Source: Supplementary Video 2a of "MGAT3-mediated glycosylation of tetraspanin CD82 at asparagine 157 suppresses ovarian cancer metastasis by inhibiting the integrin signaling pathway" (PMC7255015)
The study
The authors make human ovarian cancer lines that stably carry an empty vector (MCS), Flag-tagged CD82, or CD82 with a glycosylation site mutated (N157Q), and test how CD82 and its glycosylation affect adhesion, migration and integrin signalling.

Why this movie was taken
It is one of six (2a-f) from a high-content migration assay of stable ES2 cells, with or without RGD peptides, which compete for integrin binding to fibronectin. The file does not say which line or treatment 2a shows; by order it may be the vector control without RGD, but this is unsure. Cells were serum-starved for 8 h, plated on fibronectin in 1% serum, and monitored for 4 h at 37 °C on an Operetta system. Single panel: cells are grey on black (label not stated); coloured lines with arrowheads appear to be software tracks of individual cells. Frame interval and scale are not given.

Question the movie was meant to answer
How do individual cells move on fibronectin in this condition, and how fast, for comparison with the other five?

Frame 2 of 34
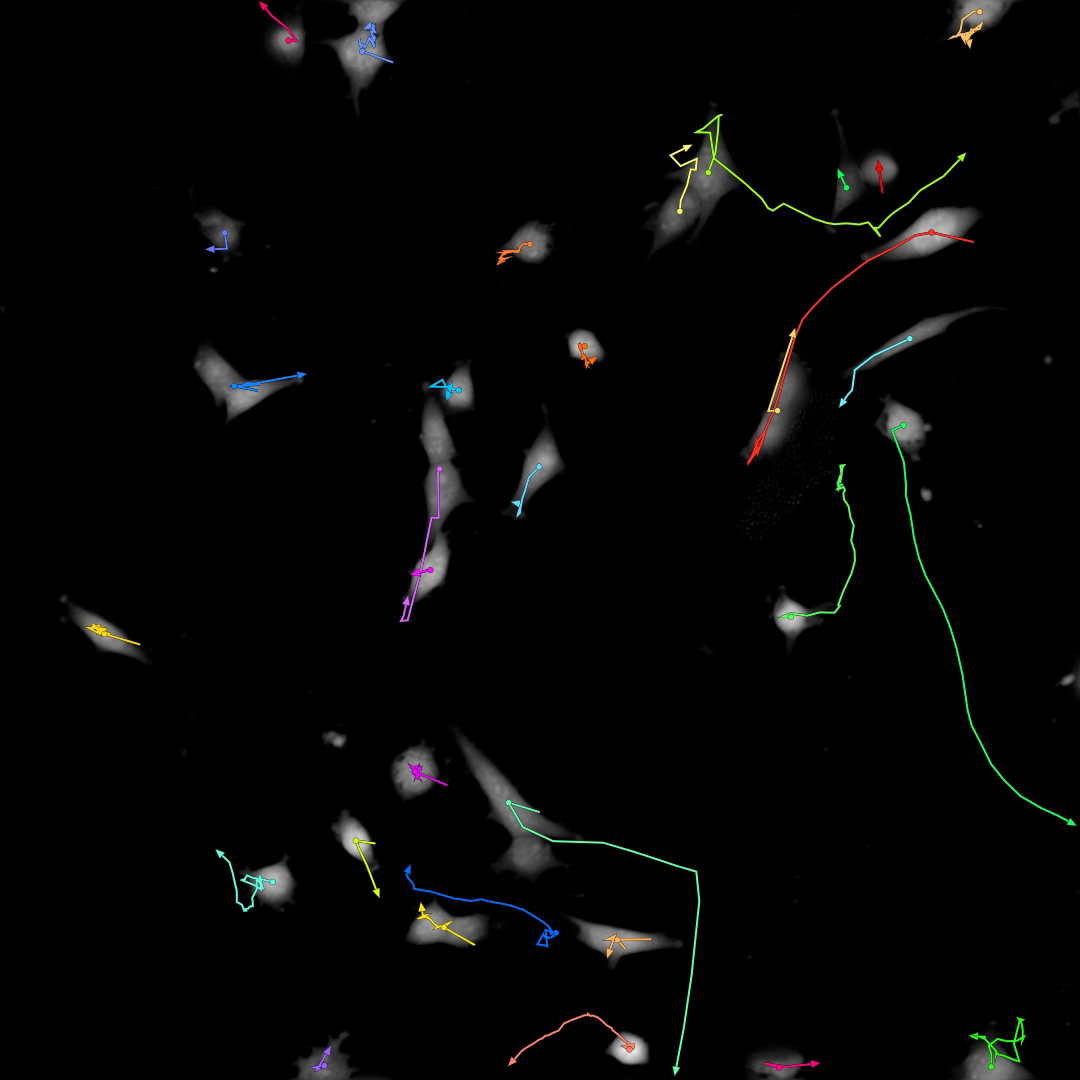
These are ES2 ovarian cancer cells crawling singly on fibronectin. In such cells, integrins, chiefly α5β1 and αv types, grip fibronectin's RGD motif and couple it through talin and focal adhesions to actin. Actin polymerization pushes the front out, new adhesions hold it, and myosin contraction and adhesion release bring up the rear. Speed therefore depends on balanced grip. CD82, a membrane tetraspanin, associates with integrins and can alter their clustering and trafficking. The assay asks whether CD82, its glycosylation or RGD competition shifts that balance; which condition this is remains uncertain.

The cells have attached but are at mixed stages of spreading and polarization. Some are long spindles with drawn-out, tail-like ends, others are broader with several corners, and several are compact and round, some fringed with short protrusions. The round ones are probably still spreading or weakly adherent, though rounding for division is possible. Most cells stand apart, so contact guides few of them, while a few pairs touch or overlap.

The tracks already run far beyond the cells, so they probably plot whole-movie paths rather than past movement. If so, motility will vary widely: a few cells travel many body lengths, while many jitter in place.

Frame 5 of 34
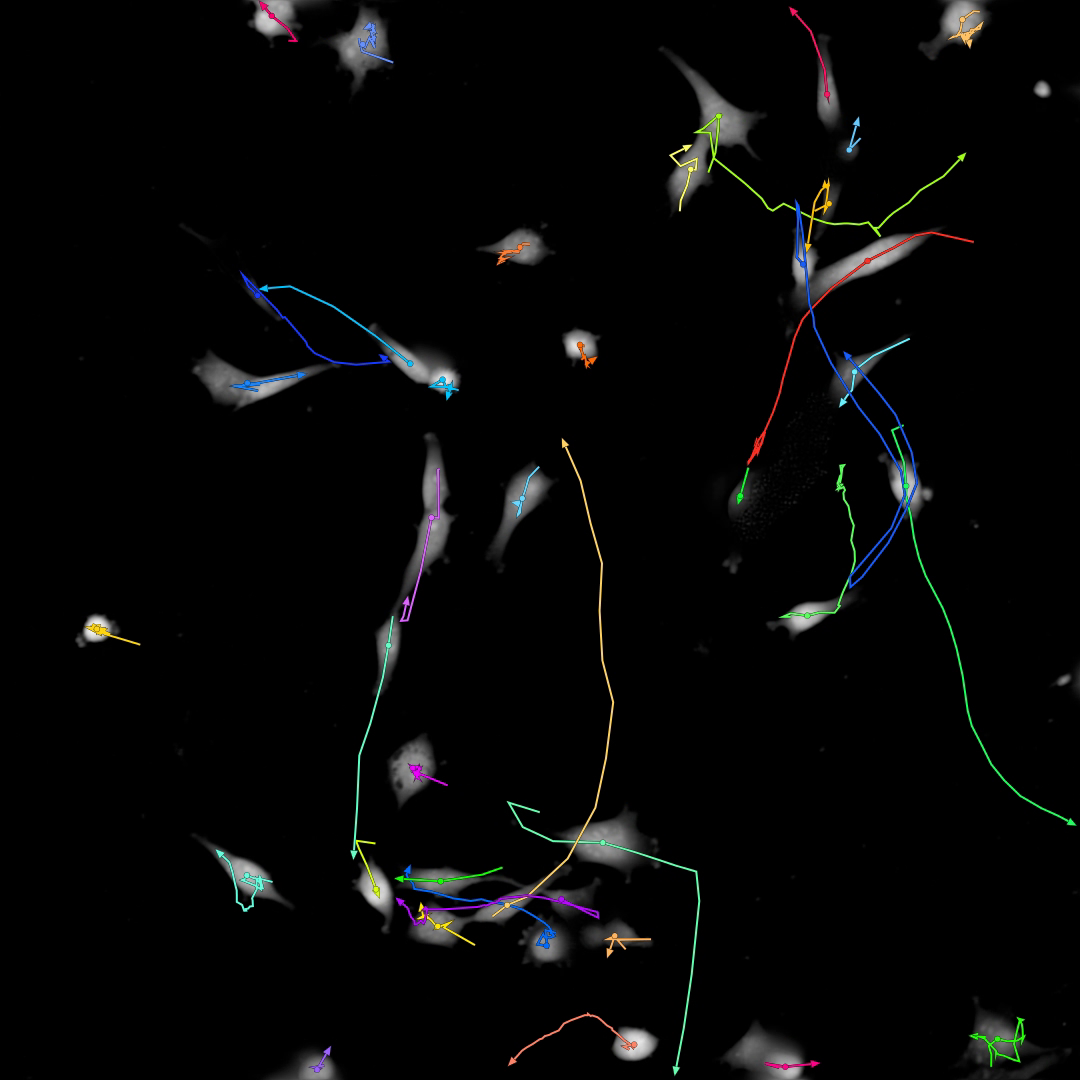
The cells are changing shape as they redistribute grip between front and rear, and some contacts are breaking. The long spindle in the lower middle pulls in its tail, broadens and moves more than a body length away from the cell it overlapped, while that neighbour stretches out and leaves in the opposite direction. This fits contact inhibition of locomotion, in which touching cells withdraw protrusions and repolarize apart, though chance separation is possible. The broadened cell keeps several corners as it goes, so a single narrow front is not needed for travel.

Rounding is reversible across the population: two formerly compact cells are now elongated, so they were probably still polarizing. Conversely, the isolated spindle at the far left shortens stepwise into a bright ball, either by losing adhesion or entering mitosis. A spindle at the right of the lower cluster goes further: it rounds into a blurred ball in one frame and is two-lobed in the next, as a dividing cell would be, though no furrow is resolved.

Cells are advancing along the pre-drawn lines, which supports reading them as whole paths. New tracks arise partly where overlapping cells separate, so some represent interrupted cell histories.

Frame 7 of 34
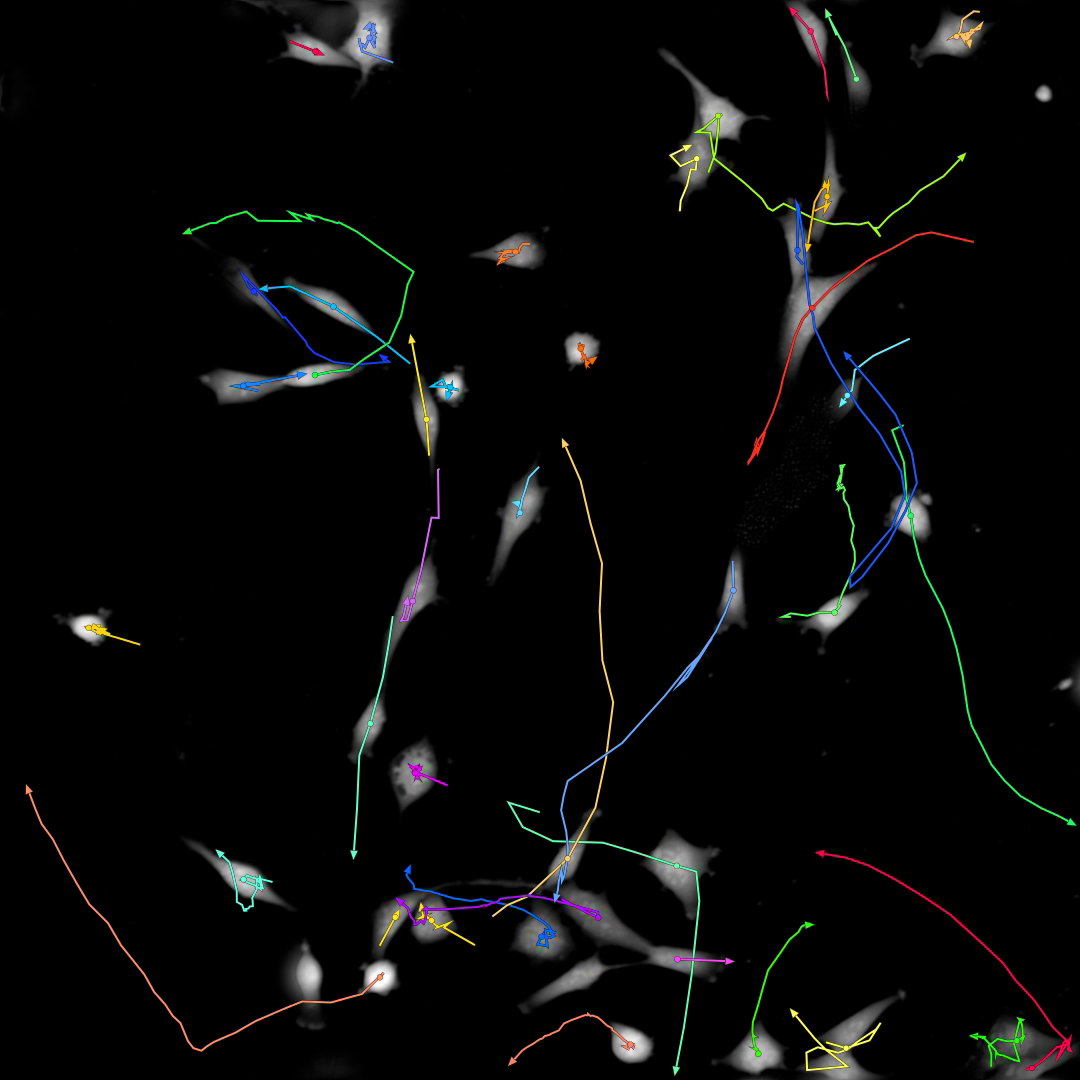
Some cells now appear to divide, so population change accompanies migration. In the lower cluster, the cell that had just rounded and become two-lobed gives way to two spread cells that draw apart with a thin strand between them. Rounding first and two cells afterwards make this a probable division, with the strand a late cytokinetic bridge or a retraction fibre.

Other pairs have other origins. Nearby, an oval cell rounds into a bright ball while a second bright, blurred-edged cell appears beside it; each carries about as much signal as the oval cell had, so the second probably settled or moved in rather than being a daughter. The long central spindle resolves into two elongated cells crawling in opposite directions without rounding first, so they had only overlapped.

Grip is also being rebuilt. The ball at the upper left flattens, then elongates, while the far-left ball re-extends without dividing, making mitosis less likely there. On the right, a cell rounds with bleb-like edges. The broad cell above the lower cluster travels about another body length.

One track jumps from the rounding cell to a neighbour, so such paths would misstate speed.

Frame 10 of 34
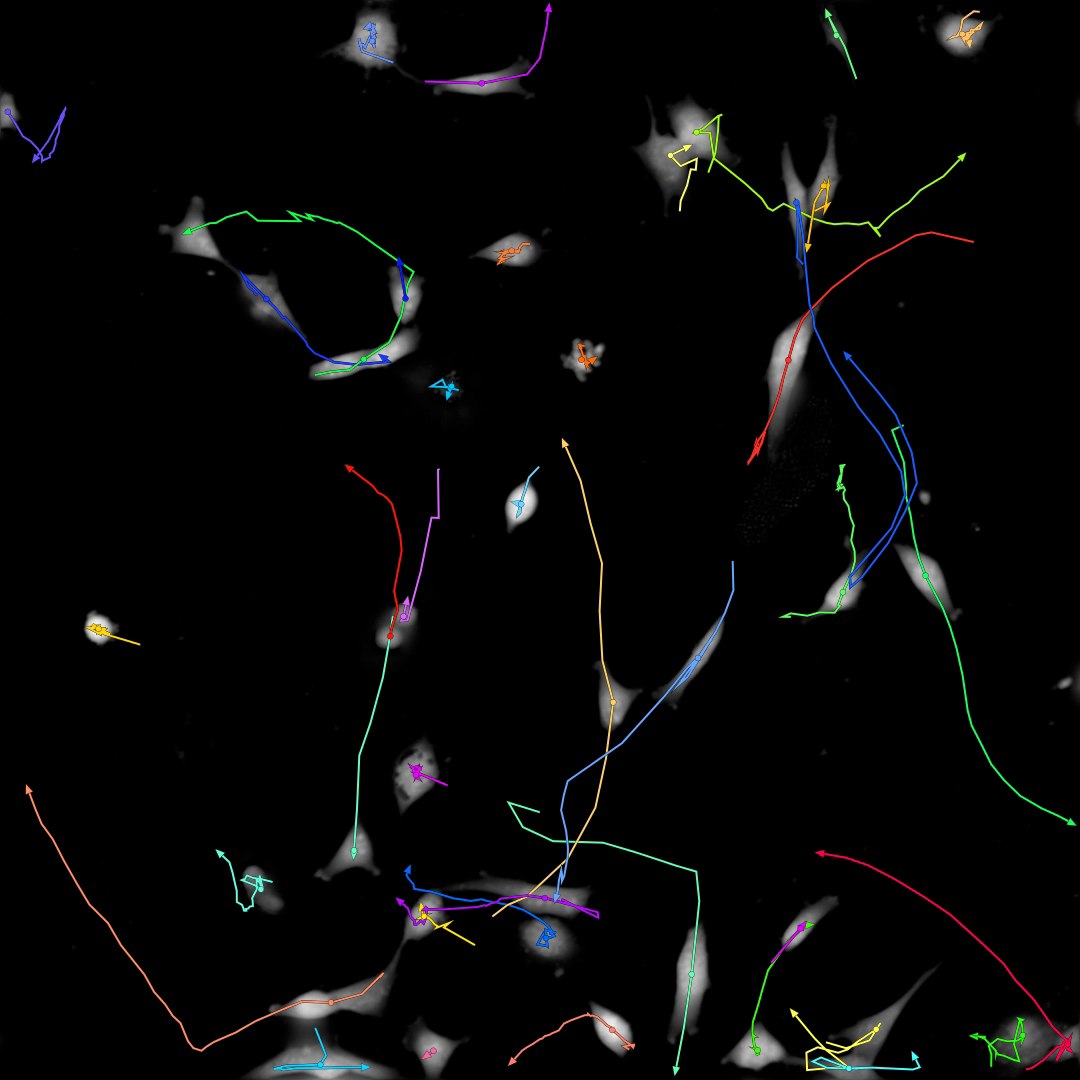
The population is dividing as it migrates, and rounding is leading to different fates. The two cells that drew apart in the lower cluster are now separate, the strand is gone, and each carries about half the signal of the spindle that rounded, as true daughters should. A second division is under way left of centre: a spindle withdraws both ends, becomes a bright ball, then resolves into two touching bodies where a second track begins. Mitotic cells generally dismantle most focal adhesions (PMC9106588) and stiffen their cortex, so migration pauses. The lower-left cell likewise rounds and becomes two-lobed, and the central spindle rounds up.

The blebbing cell on the right recovers into a travelling spindle, so its blebs were not a sign of death. Of two upper-central balls, one nearly vanishes, then returns ragged and lobed; as it does, its neighbour fades. Both have probably shifted out of focus or are detaching, though apoptosis is possible.

The broad cell above the lower group turns, narrows into a spindle and travels more than a body length, so committing to one front and rear keeps its movement efficient.

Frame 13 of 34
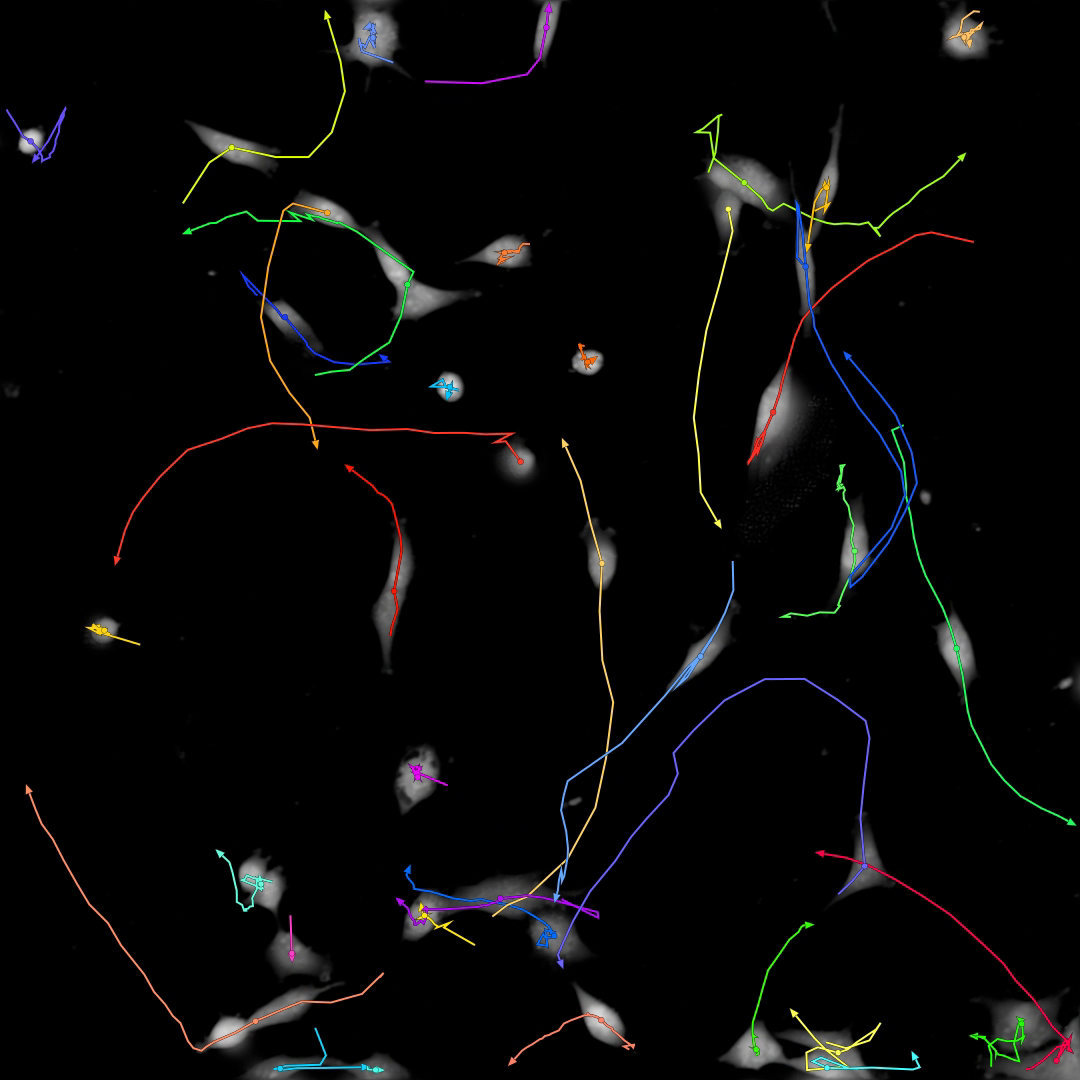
The cells are steering by rebuilding their fronts. At the top edge, a sideways spindle becomes triangular, then narrows into a spindle at a right angle to its old path. The upper-left cell that breaks from its neighbour also passes through a cornered shape as it turns. Probably competing protrusions grip the fibronectin until one wins and myosin pulls in the others. Below it, two cells follow each other around the same arc, perhaps guided by contact or by matrix the leader has altered.

The left-central pair is respreading as daughters would: its two bodies put out short blebs and corners, then lie end to end in one long outline whose total signal is close to that of the mother. The central rounded cell becomes two-lobed and drops out of focus, then a blurred ball appears about a body length away, possibly the same cell resettling after or during division. The two-lobed lower-left cell spreads again while a passing spindle crosses it.

Loss of grip is often temporary. The nearly vanished ball returns bright and round, so it probably left focus, and its ragged neighbour smooths its lobes, making active apoptotic fragmentation less likely.

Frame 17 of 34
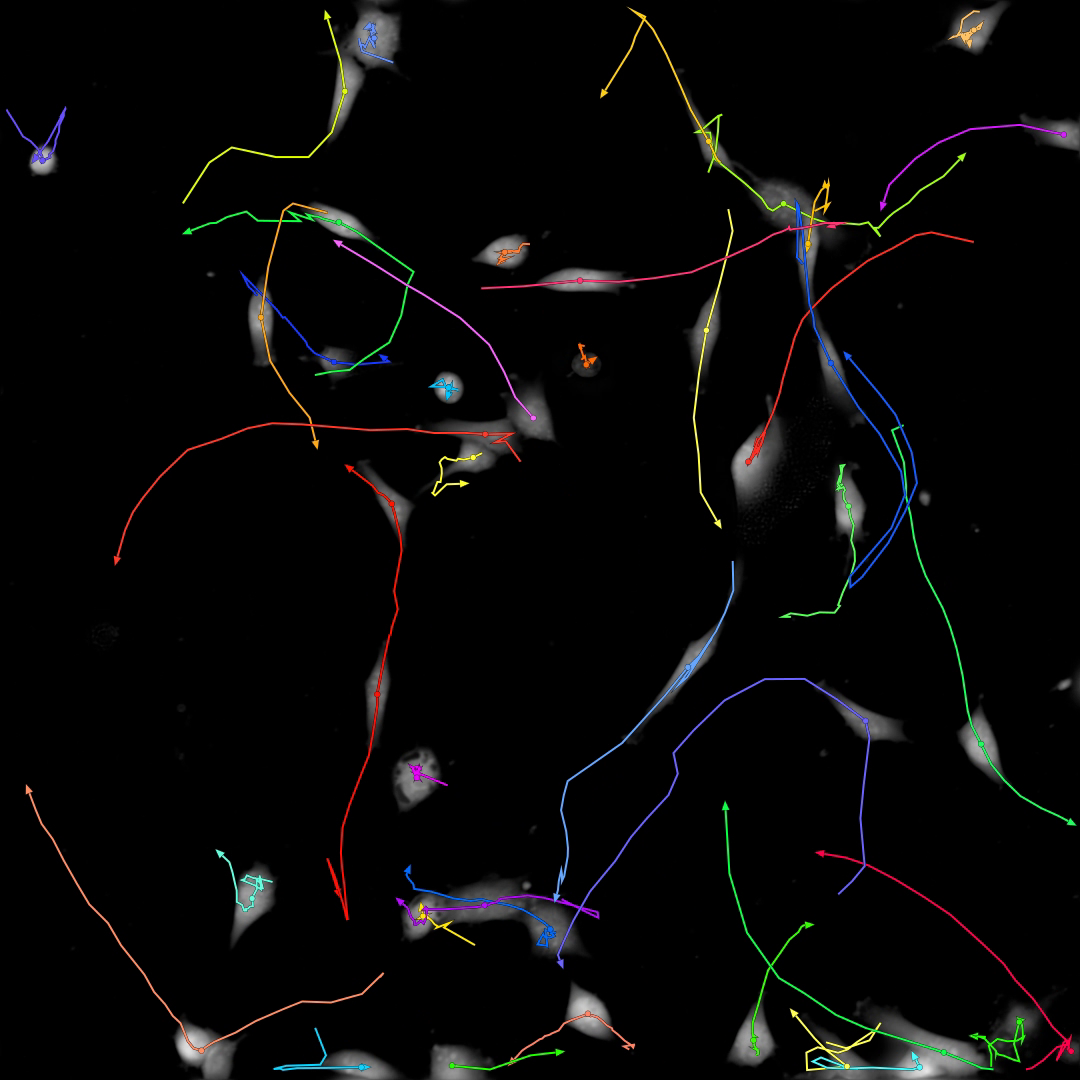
The left-central division completes and the daughters leave each other. The long outline parts into two spindles, briefly joined at a narrow waist, that crawl in opposite directions; each carries about half the signal of the cell that rounded, which fits cytokinesis far better than two cells that had overlapped. The blurred central ball settles, spreads and resolves into two overlapping cells, probably also daughters, though it was out of focus when cleavage would have occurred. The lower-left cell instead settles as one body with its full signal, so its two lobes did not yield two cells; cytokinesis may have failed, or it only rounded and recovered.

Contacts also turn cells. The arc leader meets a spindle from above, and both swing away. A follower separates from a partner that extends away, then reaches the leader's former position. An approaching spindle meets the central pair and broadens. At the lower right, the three-cornered cell becomes a spindle, briefly regains corners, then narrows and turns.

Two balls lose most of their signal between consecutive frames, the far-left one to a faint granular trace and the upper-central one to a dim, sharp outline. Earlier dimmed balls recovered, so leaving focus is likelier than rupture, though the sharp outline fits defocus poorly.

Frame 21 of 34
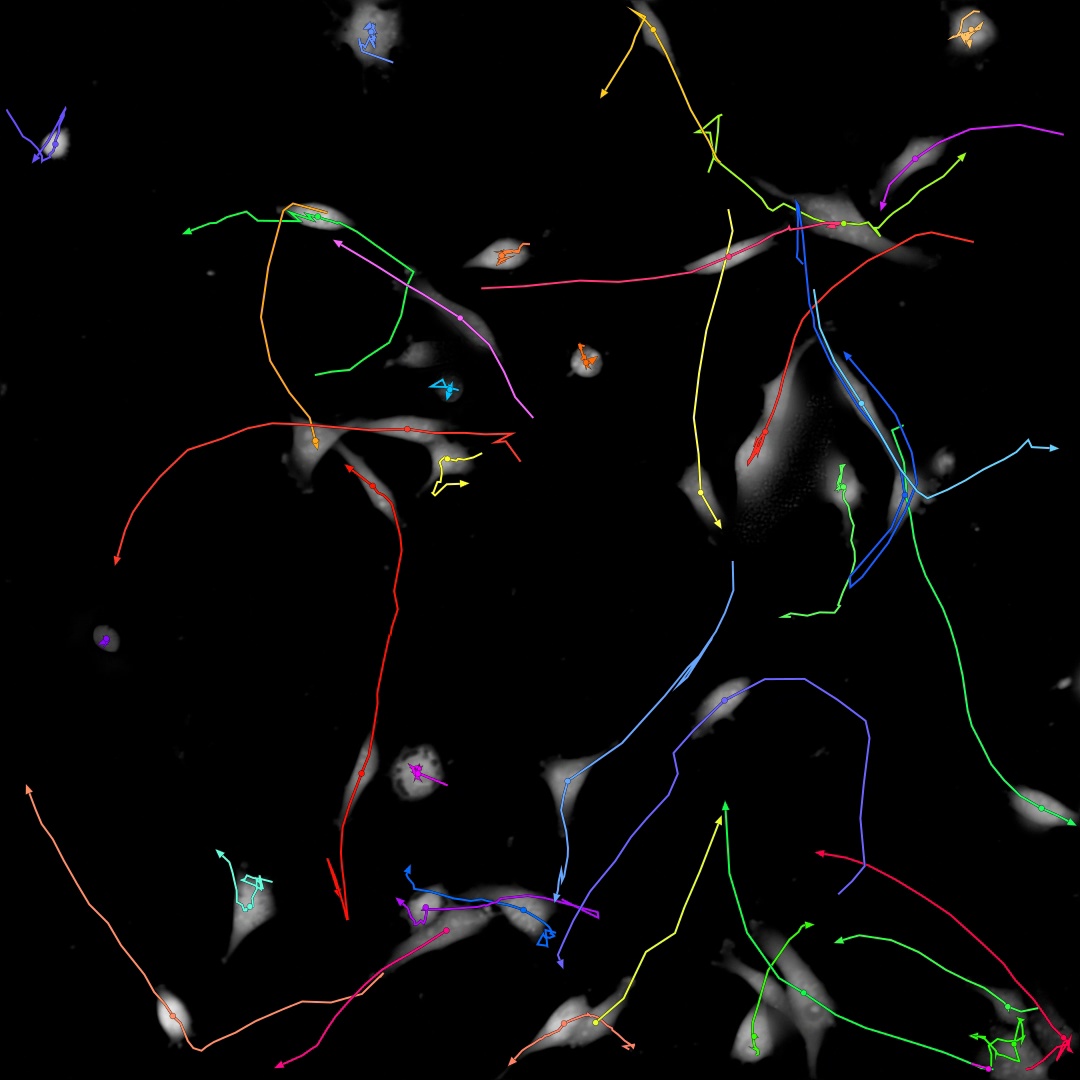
The cells are repolarizing after contact. The spindle that broadened against the central overlapping pair narrows, pushes out a frayed front on its free side and crawls away in the direction it came to favour, strengthening the case for contact inhibition of locomotion. Meanwhile the arc-following spindle reaches one of that pair as it extends outward, and becomes broad and cornered, probably because its old front has stalled and new ones compete. The cell travelling down the lower centre also turns triangular at a bend, without obvious contact, so steering does not require a neighbour.

At the central right, a long extension grows from a broad cell whose bulk barely moves. It could be a protrusion whose pull the cell's grip outweighs or a second cell lying over the first; the signal beside it is blurred and speckled throughout the movie, so its outline there is unreliable.

Both dim balls brighten again, which fits loosely attached cells shifting in and out of focus rather than membrane rupture. The far-left ball then dims once more, to about a quarter of its brightness, and another near the centre fades to an outline.

